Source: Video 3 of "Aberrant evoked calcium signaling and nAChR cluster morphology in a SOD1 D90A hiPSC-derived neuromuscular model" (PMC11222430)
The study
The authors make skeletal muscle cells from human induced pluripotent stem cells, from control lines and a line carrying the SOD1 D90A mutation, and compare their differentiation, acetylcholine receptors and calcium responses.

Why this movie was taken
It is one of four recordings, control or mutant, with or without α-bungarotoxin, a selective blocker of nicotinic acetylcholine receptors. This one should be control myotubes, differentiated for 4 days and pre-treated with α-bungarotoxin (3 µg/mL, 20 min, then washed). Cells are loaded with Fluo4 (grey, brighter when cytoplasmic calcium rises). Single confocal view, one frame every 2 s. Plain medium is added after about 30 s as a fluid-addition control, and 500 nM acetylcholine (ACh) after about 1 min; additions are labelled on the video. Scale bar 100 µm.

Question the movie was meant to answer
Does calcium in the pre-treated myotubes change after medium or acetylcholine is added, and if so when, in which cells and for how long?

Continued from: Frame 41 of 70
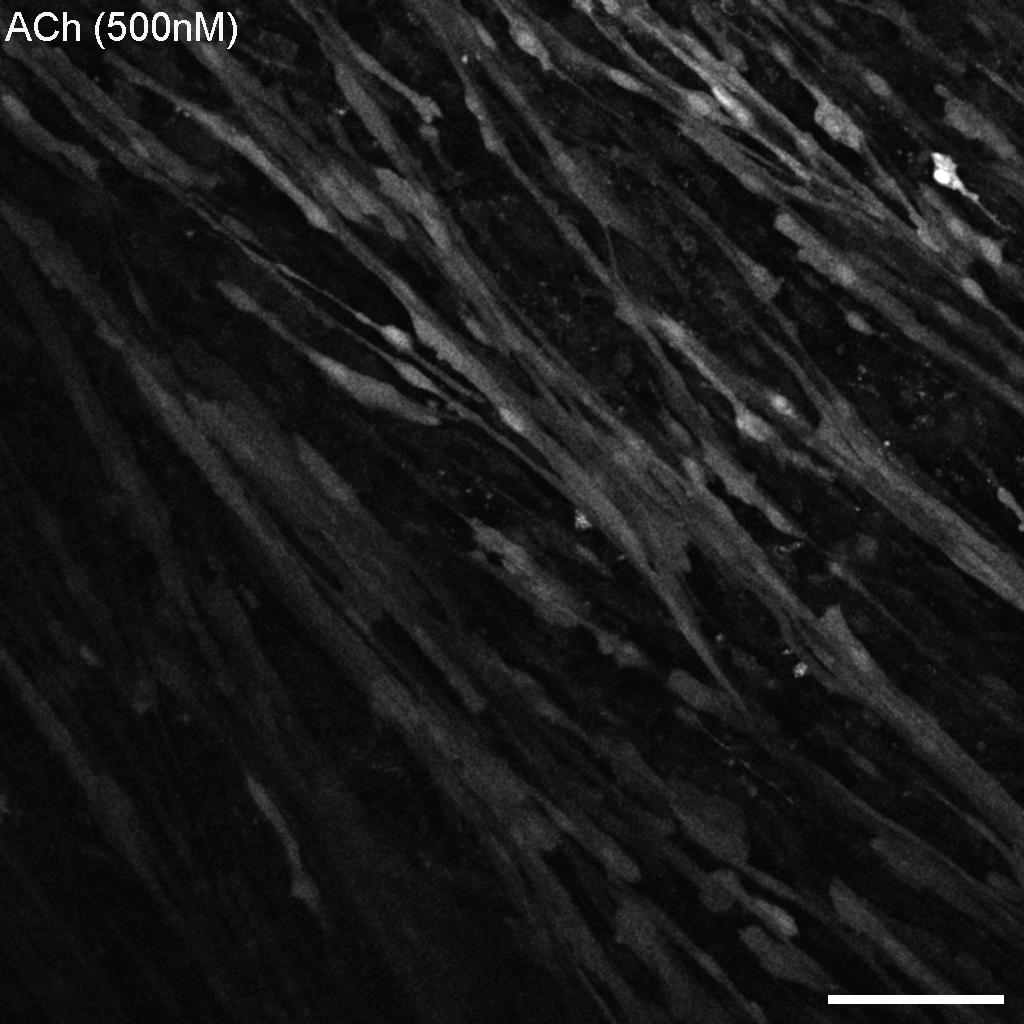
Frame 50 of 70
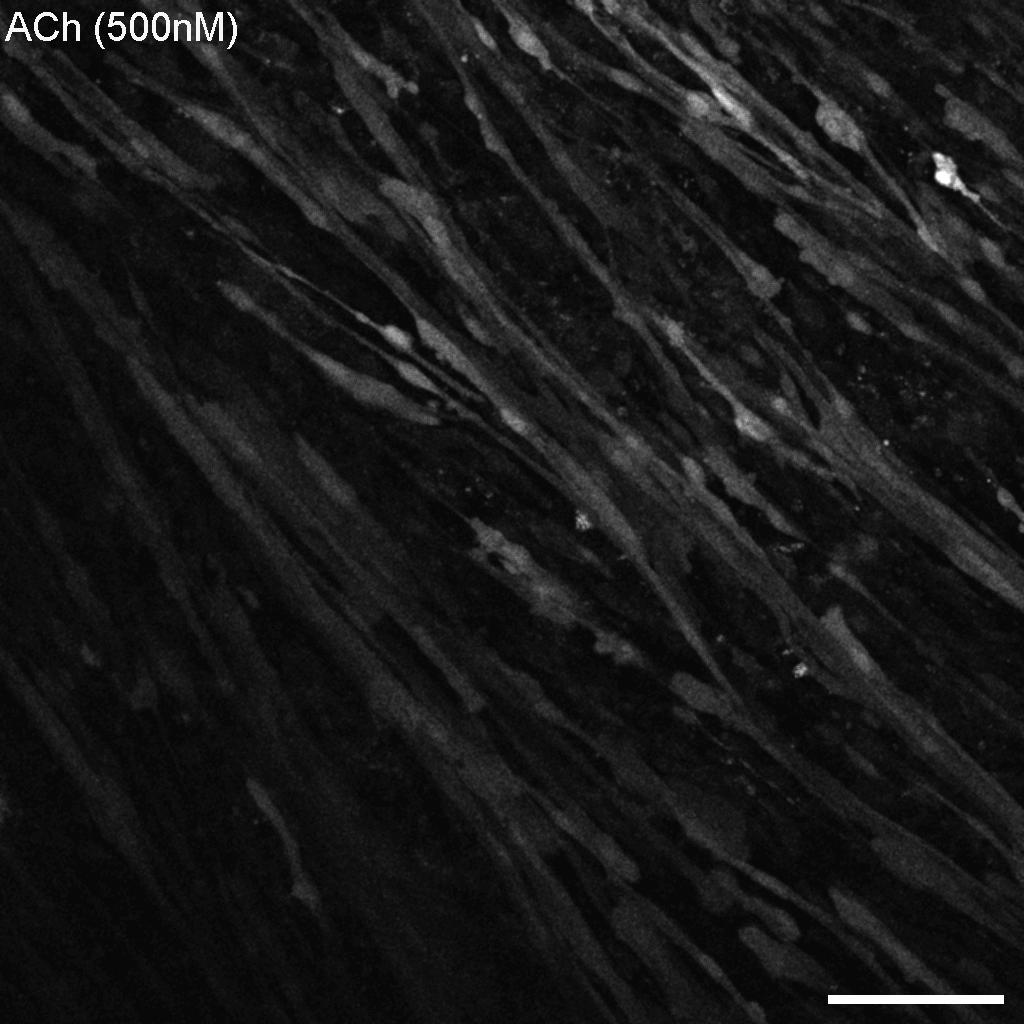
The myotubes are slowly clearing their raised calcium, but about 40 s after the acetylcholine label most remain above rest, typical lit areas keeping near 60% of their peak rise. They dim gradually along their whole length, clearest in the long central and right-hand myotubes. SERCA and plasma-membrane pumps are probably gaining over release and entry as receptors desensitise or cholinesterase removes acetylcholine; the movie cannot separate these. Bleaching should contribute little, since the bright resting cells changed little before stimulation.

One slender cell right of centre, with a small rounded middle, behaves differently. Its calcium jumps at frame 41, falls almost to rest by frame 47, jumps again along the cell at frame 48 and has lost about half of that rise by frame 50 to 51. Each jump fits within one 2 s interval and each fall halves in about 4 s, as expected if brief releases are followed by SERCA uptake. Its neighbours do not follow these jumps, so it is probably firing repeatedly on its own. The broad right-hand myotube also brightens briefly at frame 44, so repeated firing is not confined to small cells.

The cell near the top draws its forked tip in by roughly another 20 µm, slowing as it goes, so its shortening was not finished, consistent with sustained contraction at a weakly anchored end.

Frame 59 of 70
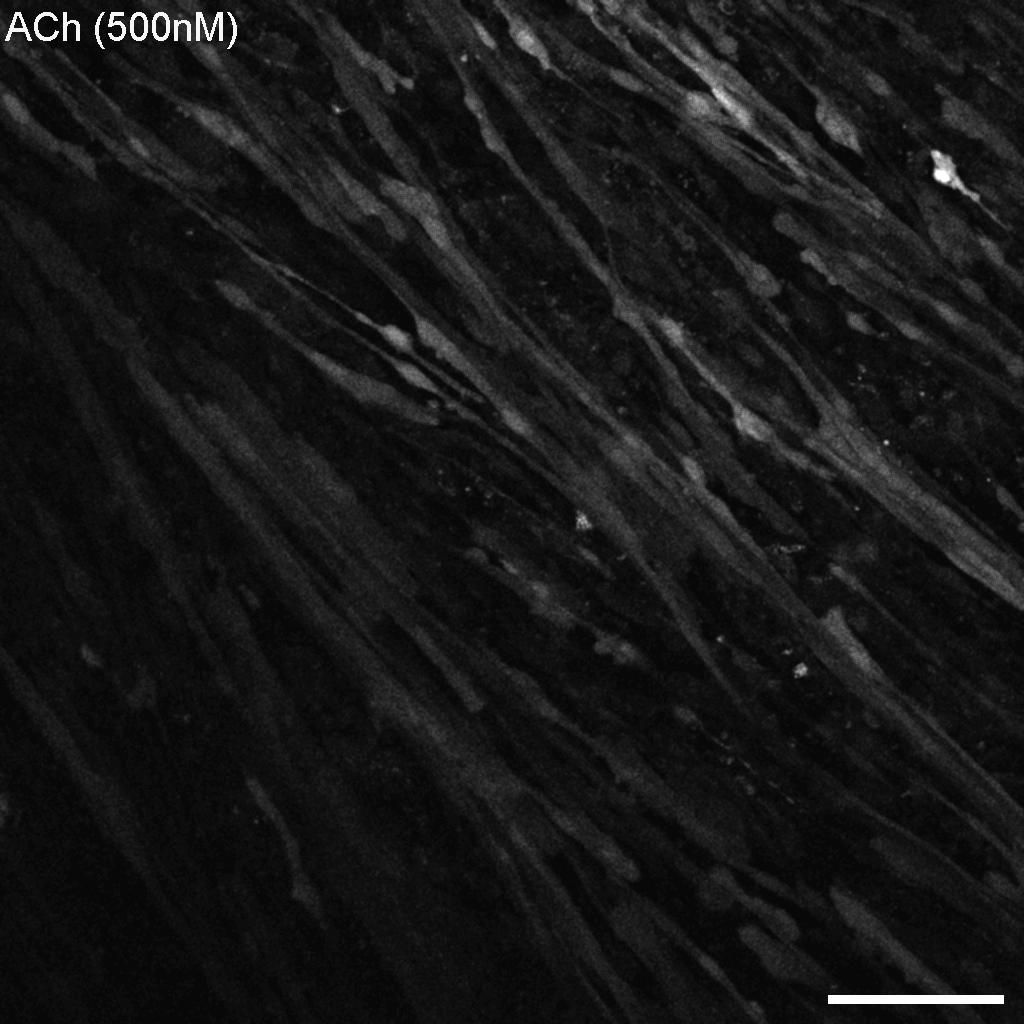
The culture-wide calcium response is giving way to separate, repeated firing in individual cells, about 58 s after the acetylcholine label. Typical lit areas still keep about half of their peak rise, but the decline is broken by brief rebounds. The spindle-shaped cell beside the broad right-hand myotube and a long upper-left cell rise again together at frame 53, other central and upper cells at frame 56, and the broad right-hand myotube at frame 59, each within one 2 s interval. A tapered process at the upper right flares at frames 50 to 52 and is dark by frame 54. Repeated depolarisation with store release is the likeliest cause, and it would help keep mean calcium above rest.

Other cells simply recover faster than their neighbours. The irregular cell below centre loses most of its signal between about frames 51 and 55, and a short cell against the central myotube drops towards background between about frames 52 and 59. Such uneven recovery makes simple loss of acetylcholine from the medium an incomplete explanation. Cells probably differ in receptor desensitisation, repolarisation or SERCA capacity, and bleaching would not be so selective.

The small rounded cell that fired at frame 48 is close to rest from about frame 55 and has not refired by frame 59. The cell near the top creeps in only a few micrometres more and shows no relaxation.

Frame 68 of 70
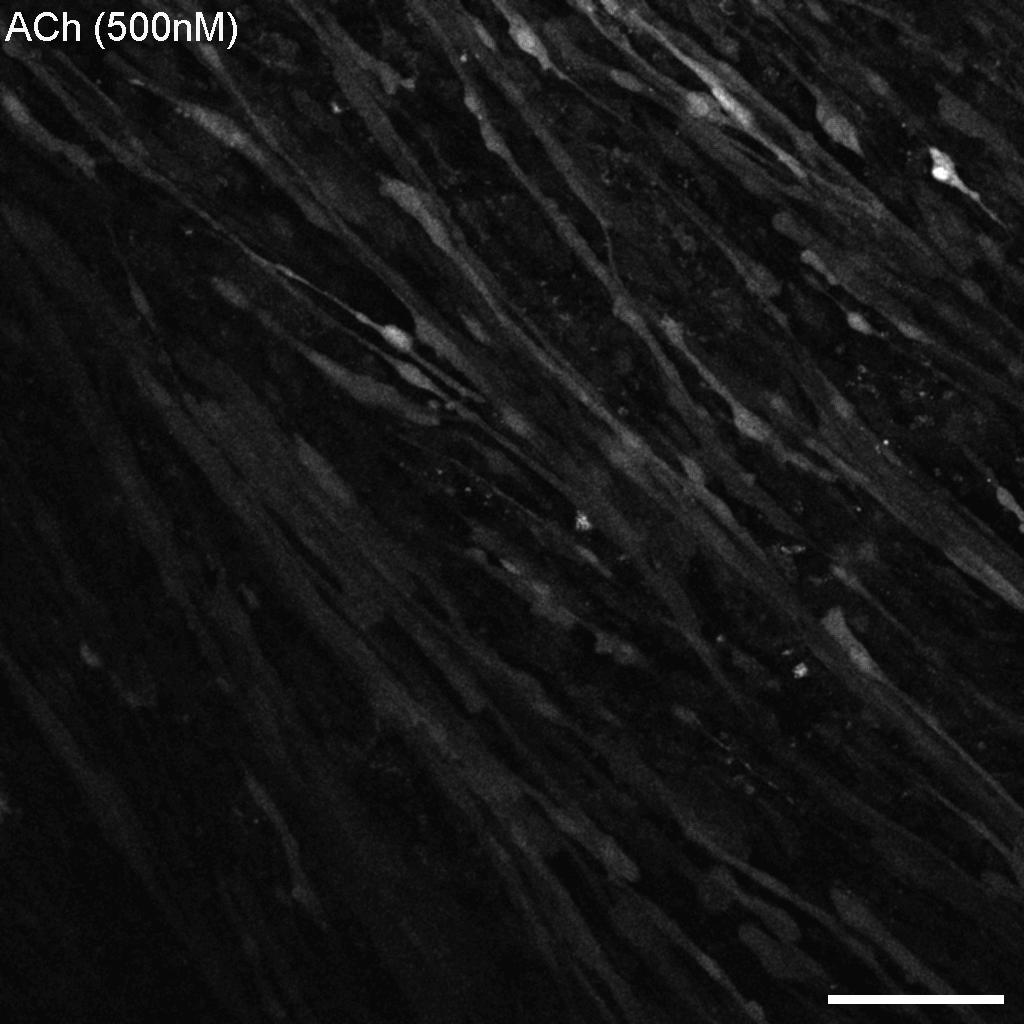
The myotubes continue to clear calcium unevenly, and about 76 s after the acetylcholine label many cells are still firing. Typical lit areas keep a little under 40% of their peak rise, so removal is only slowly gaining on release or entry. The broad right-hand myotube falls back by frame 61 from its brief rise at frame 59. The tapered process at the upper right flares again at frame 60, the broad central myotube at frame 62, and a long upper-left cell at frame 65, so both large and small cells take part.

The spindle-shaped cell beside the right-hand myotube cycles most clearly. It is bright at frame 59, dim at 61, bright at 62 and 63, dim at 65 and bright at 66, then partly lower by 68, while adjacent cells stay visible in the same plane. Repeated depolarisation, with SERCA emptying the cytoplasm between bursts, probably drives this; store-driven calcium oscillations would look similar. The small cell against it, which jumped at frames 41 and 48, jumps again at frame 61, when the spindle is dim, so the two are not firing in step and the small cell had only paused. Some of the apparent plateau elsewhere may therefore be rapid firing blurred by sampling and Fluo4. The retracted cell near the top shows no clear relaxation.

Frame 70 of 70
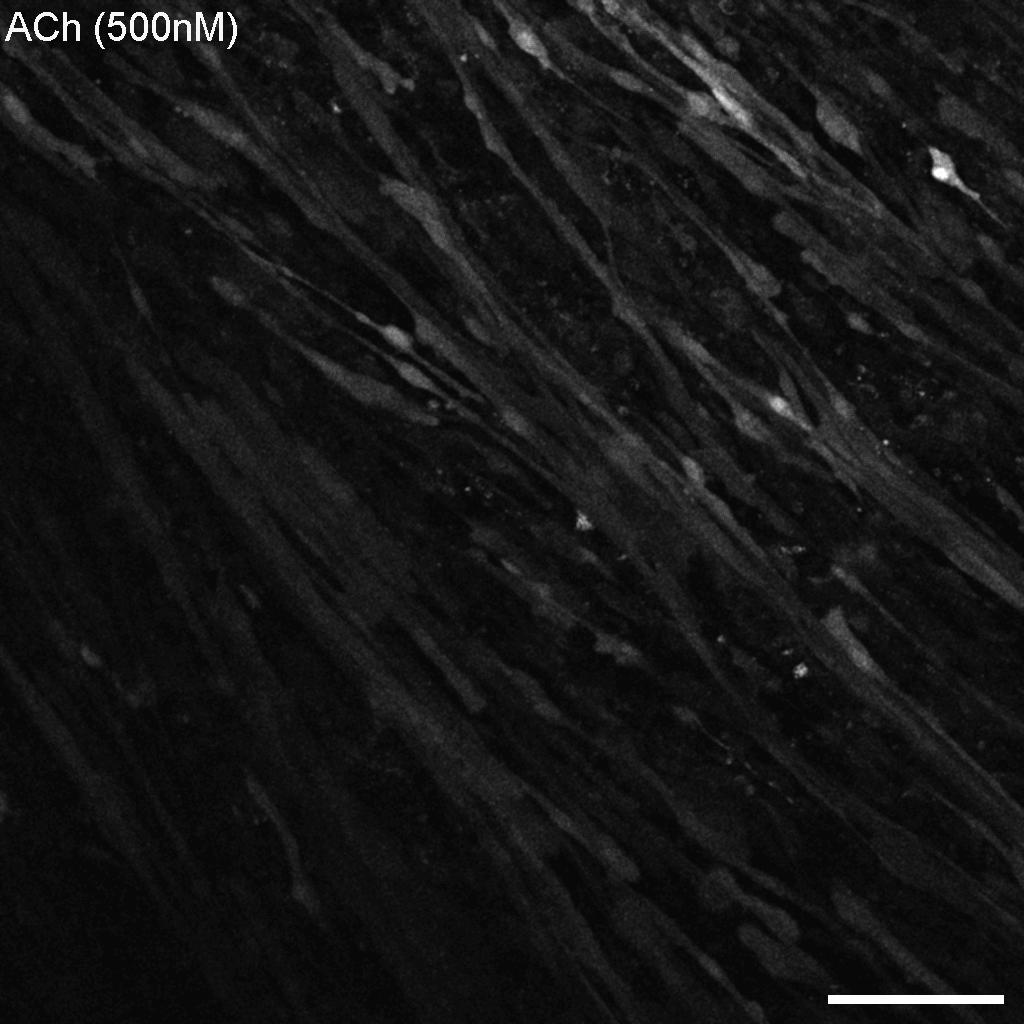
Calcium signalling has not ended when the recording stops, about 80 s after the acetylcholine label: many large myotubes still hold calcium above rest, while individual cells keep cycling. The small cell beside the spindle-shaped cell lights for the fourth time since its first response, at frame 70, after jumps at frames 41, 48 and 61. Its gaps of 14, 26 and 18 s are irregular, and the spindle is relatively dim at this moment, so these neighbours again fire independently. A different small rounded cell right of centre, which has repeatedly risen and fallen, loses nearly half of its added signal between frames 68 and 69.

Overall, medium evoked no shared response. Acetylcholine gave a brief transient in the first cells within about 2 s of its label, a rise in most myotubes by 8 s, then slow and incomplete recovery with repeated firing. In the companion recording of control myotubes without toxin, more of the field responds, the rise relative to resting Fluo4 is about twice as large, and it is half complete about 4 s sooner. If the toxin was applied as described, that fits a partial block that weakens and delays the response, although two single fields with unmatched dye loading cannot establish how much.

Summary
These young human myotubes normally turn acetylcholine into calcium: nicotinic receptors depolarise the membrane, Cav1.1 triggers RyR1 to release stored calcium, and pumps such as SERCA clear it. The movie shows only the calcium, through Fluo4; the molecular steps are known from other work. For the first 58 s most cells rested, with isolated flashes in single cells between about 4 and 32 s. Medium, labelled from 28 s, evoked no shared response. The acetylcholine label appeared at 58 s. A group of myotubes at the upper right fired a brief transient at 60 s and largely recovered; from about 64 to 66 s most visible myotubes rose nearly together, and late cells until about 70 s. Several cells pulled in their ends from 68 s on. Calcium then fell slowly, typical lit areas keeping about half their peak rise at 116 s and a little under 40% at the end. Many cells, large and small, rose again briefly during this decline, so repeated firing probably helped sustain it, with continued depolarisation or calcium entry also possible.

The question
Calcium did change after acetylcholine, but not detectably as a population after medium. Frames 15 to 29 show only a few single-cell changes, like those before any addition. After the label at frame 30, the first cells rose by frame 31. The culture-wide rise began late in the scan of frame 33, was visible in most myotubes at frame 34, and reached others by about frame 36. The dish was jolted at frames 28 and 29, so delivery may have begun up to 4 s before the label. Raised calcium lasted at least 70 s in many cells, but recording ends at frame 70 before recovery. In the companion recording of control myotubes without toxin, the rise relative to rest is about twice as large and half complete about 4 s sooner. If the pre-treatment was as described, block was probably partial, or another receptor contributed; replicate fields with matched dye loading are needed to say how much it reduced the response.

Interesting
Some cells contract. Ends begin to pull in between frames 34 and 35. A cell below centre draws in its end by about 20 µm by frame 41, and one near the top waits until about frame 38, then retracts by about 50 µm without relaxing. This could mean working myofibrils with weak end attachment. I am fairly sure of the shortening, less of its cause; a myosin inhibitor and sarcomere staining would test it.

Neighbouring cells cycle calcium independently. One small cell right of centre jumps at frames 41, 48, 61 and 70, out of step with the spindle-shaped cell beside it, and even the broad right-hand myotube rebounds at frames 44 and 59. They may fire repeatedly with little electrical coupling. I am fairly sure of the cycling, less of its origin; faster imaging with voltage dye, tetrodotoxin or ryanodine would separate firing from store oscillations.

Upper-right myotubes respond twice: a short transient at frame 31, then a sustained rise at frame 34. The first may be a single action potential from a leading trace of acetylcholine and the second the main dose, but that is a guess. Cells touching already active myotubes also respond late, in frames 35 and 36. Controlled perfusion with a tracer dye, then staining of the same cells for receptors, would separate delivery from cell differences.

